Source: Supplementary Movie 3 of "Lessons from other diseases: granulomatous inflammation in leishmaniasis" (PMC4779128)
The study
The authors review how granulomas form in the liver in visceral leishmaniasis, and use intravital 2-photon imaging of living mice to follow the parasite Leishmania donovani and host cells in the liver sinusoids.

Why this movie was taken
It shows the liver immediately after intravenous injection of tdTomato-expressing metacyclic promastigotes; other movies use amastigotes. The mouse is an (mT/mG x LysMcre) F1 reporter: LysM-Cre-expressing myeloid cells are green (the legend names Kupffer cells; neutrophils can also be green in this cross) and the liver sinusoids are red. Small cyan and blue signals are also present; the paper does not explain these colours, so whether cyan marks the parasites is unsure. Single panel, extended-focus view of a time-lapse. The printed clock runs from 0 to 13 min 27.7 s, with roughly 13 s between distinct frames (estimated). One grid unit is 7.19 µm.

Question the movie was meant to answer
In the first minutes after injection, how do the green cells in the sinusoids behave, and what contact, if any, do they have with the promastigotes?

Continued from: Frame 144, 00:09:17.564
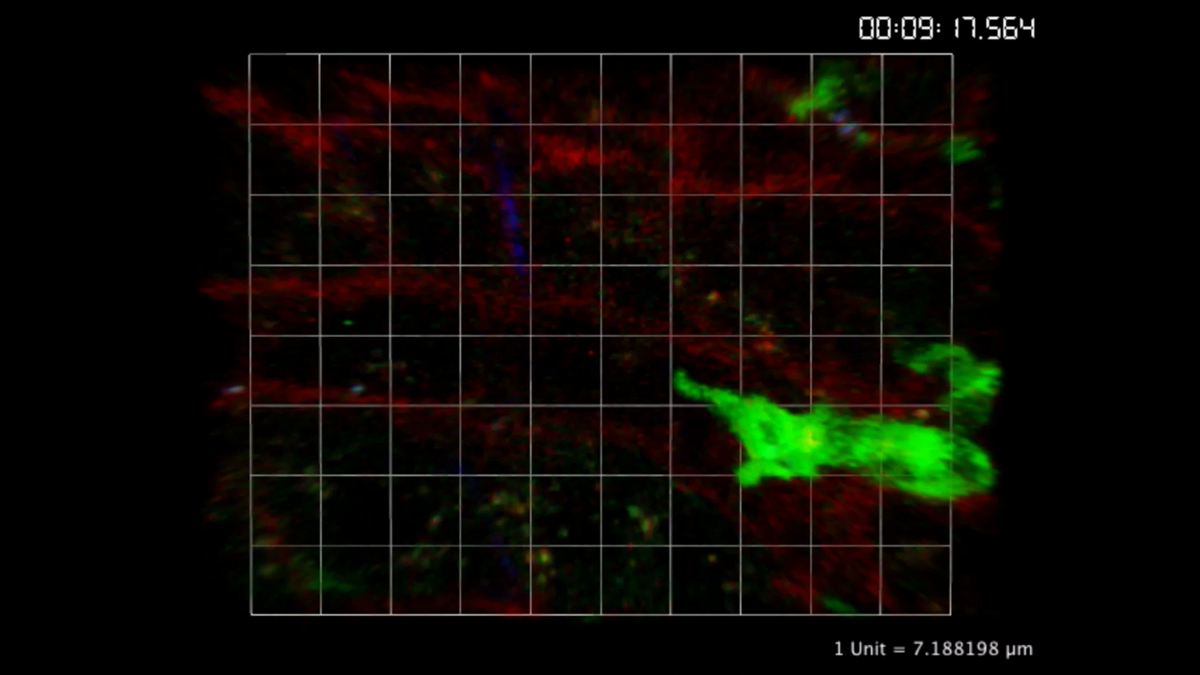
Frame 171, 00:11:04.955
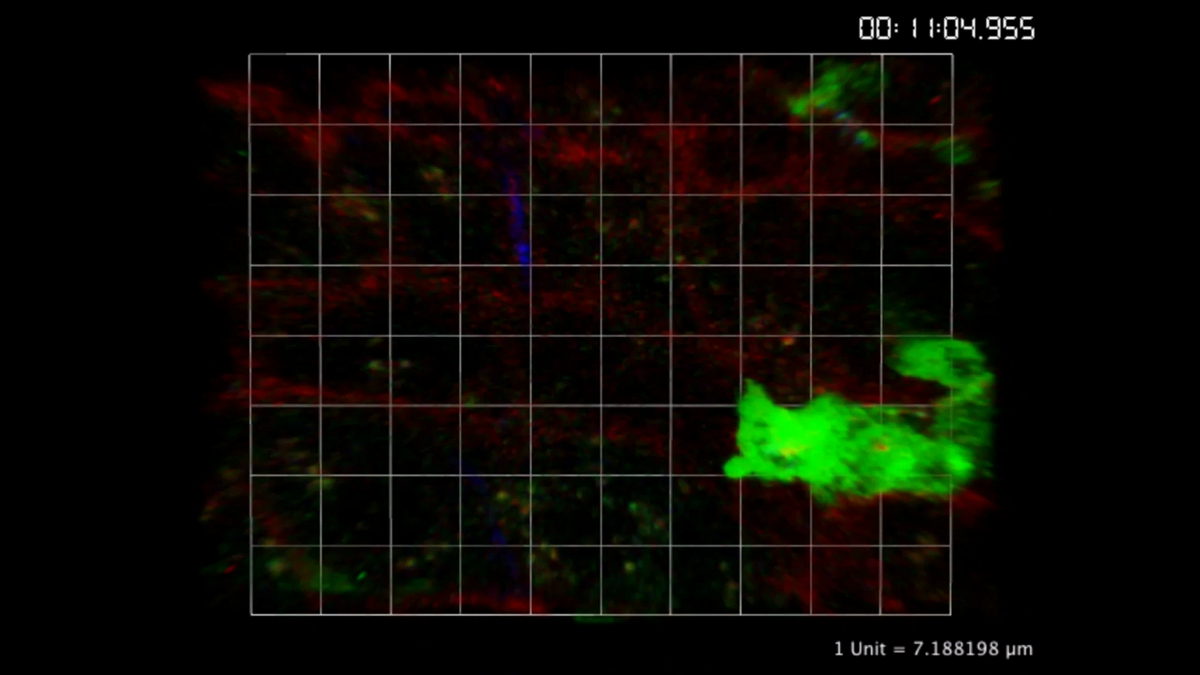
The LysM-Cre-positive cells gather into a three-cell cluster, as the third cell reaches the edge cell and the inner cell gives up its excursion. The inner cell's long process swings and shortens by 9:30 and becomes a blunt arm by 9:43. By 10:51 the cell is compact, with two corners that probably still anchor it. This favours a brief, actin-driven probe over a step in migration. A crisp border at 10:51 supports two apposed cells. The third cell's lower arm meets or overlaps the edge cell from 9:43, while its upper lobe thickens. In damaged tissue neutrophils cluster through LTB4 relay signalling (PMC7372224), but three cells could meet by chance.

The tomato-positive spot drifts another 2–3 µm with the compacting inner cell. If it is one object throughout, it has moved about 8 µm since 6:28, from the gap between the cells into the inner cell's body, while the unidentified spots shifted only 1–2 µm and the other way, with the tissue. That contrast makes it the best evidence here for attachment or uptake, though more than one spot at 10:11 makes tracking uncertain. The second tomato-positive spot, near the cell border, hardly moves. Either could be parasite or host membrane. The upper cell still has not clearly engulfed its neighbouring spots.

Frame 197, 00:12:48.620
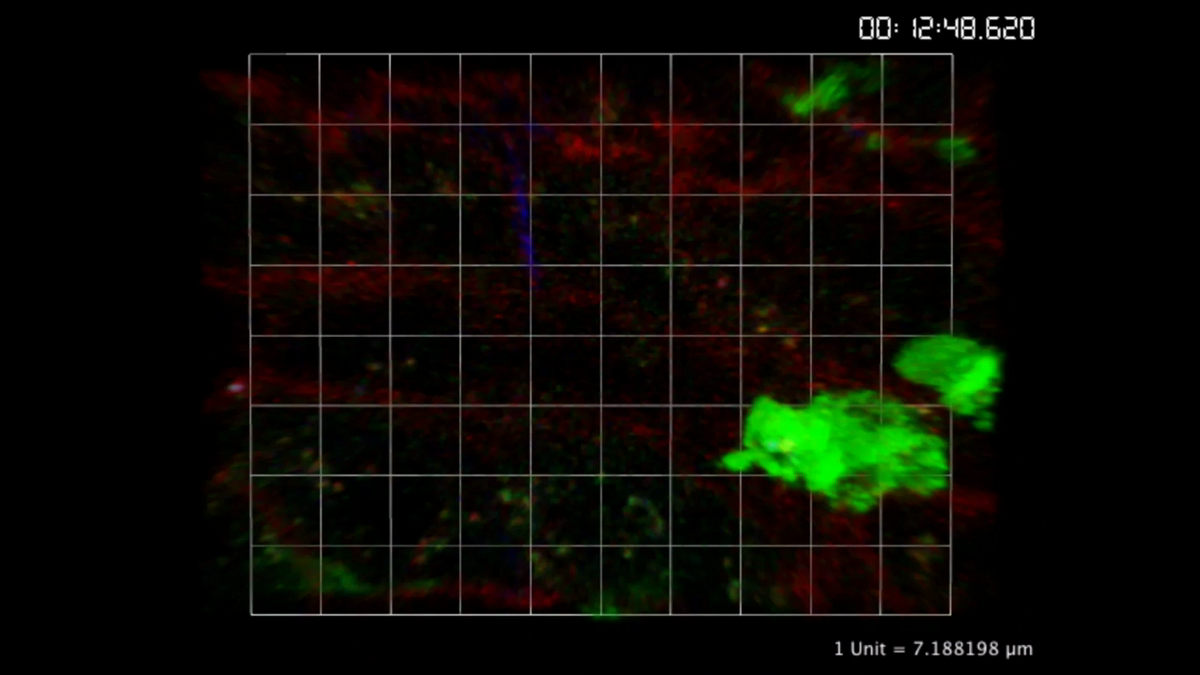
The three-cell cluster loosens as the third LysM-Cre-positive cell withdraws, so what I called a gathering was a brief encounter, and the case for sustained chemoattractant-driven clustering weakens. Its lower arm shortens from 11:30, and by 12:35 a clear gap separates it from the edge cell while its body stays in place, suggesting actomyosin retraction of a probing arm. The inner and edge cells remain apposed or overlapping. The edge cell draws in its outer end by 2–3 µm; the inner cell's upper corner blunts by 12:48, but its narrow lower knob persists, probably as an adhesion.

The tomato-positive spot near the cell border fades after 11:43, through movement, depth or masking. The inner cell's spot now stays within about 2 µm, at times doubled or drawn out into a short streak (11:56). The signal beside it at 11:17 and 12:48 lies within about 2 µm of the stationary cluster's old site, so it is probably that cluster showing through rather than new material. The tomato-positive spot could be an attached or internalized promastigote, but host membrane or overlap remains possible. Other unidentified spots recur along endothelium far from these phagocytes, apparently unpursued.

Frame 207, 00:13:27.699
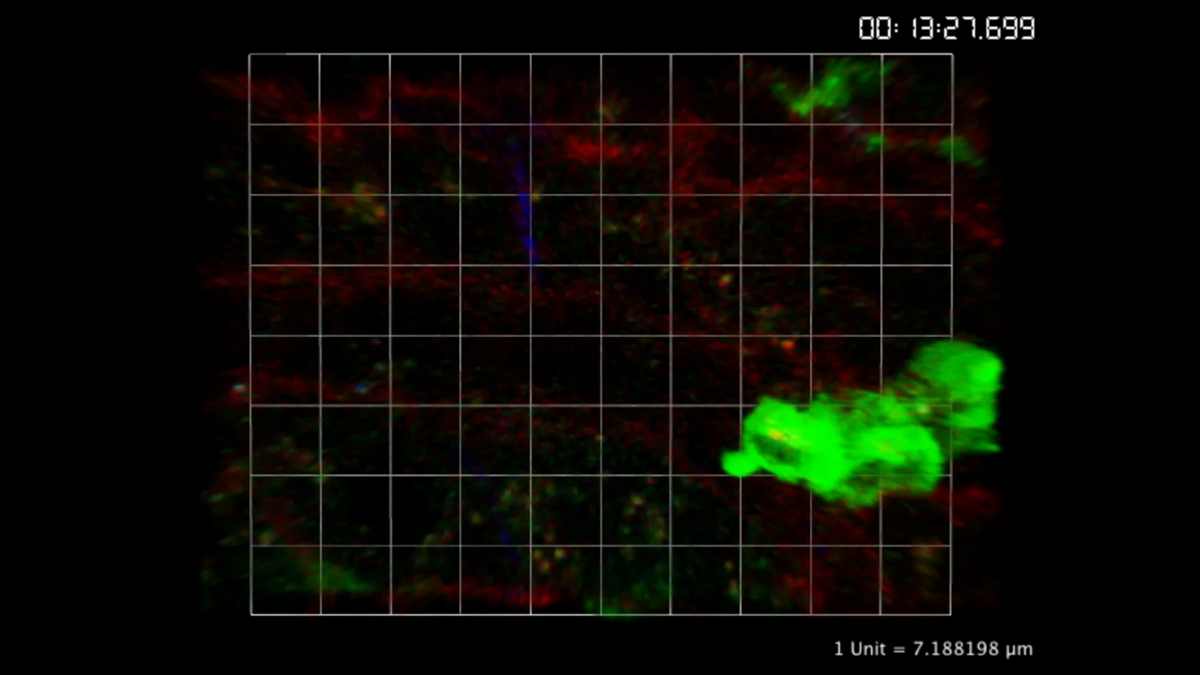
The third LysM-Cre-positive cell re-establishes contact almost at once, so what I called a brief encounter is better read as repeated touching. By 13:01 a thin bridge spans the gap to the edge cell and by 13:14 it is broad. At 13:27 the contact persists while the third cell's body has shifted about 2 µm away, which fits renewed actin-driven protrusion, though overlap in depth is possible. The speck that now lies under the bridge is the fixed spot the edge cell covered and then uncovered earlier; the new arm covers it without displacing it, so capture is again not shown.

The inner cell stays anchored by its knob, now rounded, and a dark hollow like the one it showed earlier reopens, about 3–4 µm wide by 13:27. Its tomato-positive spot becomes a streak on the hollow's upper rim, less than 2 µm from before. A phagosome is conceivable, but a fold or nucleus would look similar.

Overall, these phagocytes probe, crawl and touch repeatedly. They pass over fixed spots without carrying any away, while one tomato-positive body ends up within the inner cell's outline; the cells' identity and any uptake remain unproven.

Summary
Liver sinusoids slow the blood so that phagocytes on or near their thin endothelium can intercept particles. Here LysM-Cre-positive cells used several contact modes within 14 minutes of parasite injection. Until about 3:27 the central cell extended and withdrew processes in place, then shifted about 6 µm by 4:19, probably by actin-myosin remodelling. By 5:24 it had apparently moved down the lane, too fast for ordinary crawling and perhaps helped by flow, though the 13 s gap leaves its identity uncertain. A cell then settled over a cluster of unidentified spots that had been there since time zero (5:24–5:50). It touched a neighbour by 6:42, partly separated, and rejoined by 9:17. A third cell entered from 8:00, made contact from 9:43, had withdrawn by 12:35 and reconnected by 13:01. The upper, partly imaged cell largely kept its place. Motile and sedentary phagocytes therefore share this tissue, and the motile ones alternate between probing, displacement and repeated touching.

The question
Partly. The movie clearly shows how the cells behave: probing (0:00–3:27), a short crawl (to 4:19), displacement and arrest (5:24–5:50), then touching among cells (6:42–13:27). Contact with promastigotes is likely at best. The best candidate is tomato-positive: a streak about 10 µm long beside the arriving cell at 5:24, then a 2–3 µm body in the gap between two cells. It lay still until an arm covered it at 6:42, and a matching spot then moved about 8 µm into the inner cell's body by 11:05. That fits attachment or uptake of a tdTomato promastigote, but the spot was briefly lost and host membrane shares the fluorophore. The spot cluster and the edge cell's spot were covered by cells yet stayed where they were, so neither was captured. Rapid reshaping and displacement suit neutrophils or monocytes better than anchored Kupffer cells, but Kupffer cells also protrude actively (PMC9525399), and without a lineage marker identity stays open.

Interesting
First, the tomato-positive body and the unidentified spots behaved oppositely: the body moved inward with a cell, while the spots moved only 1–2 µm, the other way. This suggests that the cell carried only the body. Confidence is moderate, since one object was followed with gaps. Faster scans, depth-resolved views and parasites with a fluorophore absent from the host would test it.

Second, the unidentified spots are probably not parasites. They sat at fixed sites from the first frame, emitted mainly outside the tomato channel and drifted slowly with the tissue. In another movie of this study similar beads stay outside a LysM-Cre-positive cell while a tomato-positive body comes to lie within its outline. Vitamin A droplets of stellate cells autofluoresce (PMC2409438) and would fit. Uninfected controls, emission spectra and a stellate-cell marker would decide.

Third, a thin, straight structure at least 10 µm long near the upper endothelium persisted throughout, shifting about 2 µm late in the movie along with the spots. It could be a collagen fibre giving second-harmonic signal, so it serves as a tissue landmark. Its persistence is clear, its identity a guess. Tuning the laser to see whether emission stays at half the excitation wavelength, plus collagen staining, would test it.

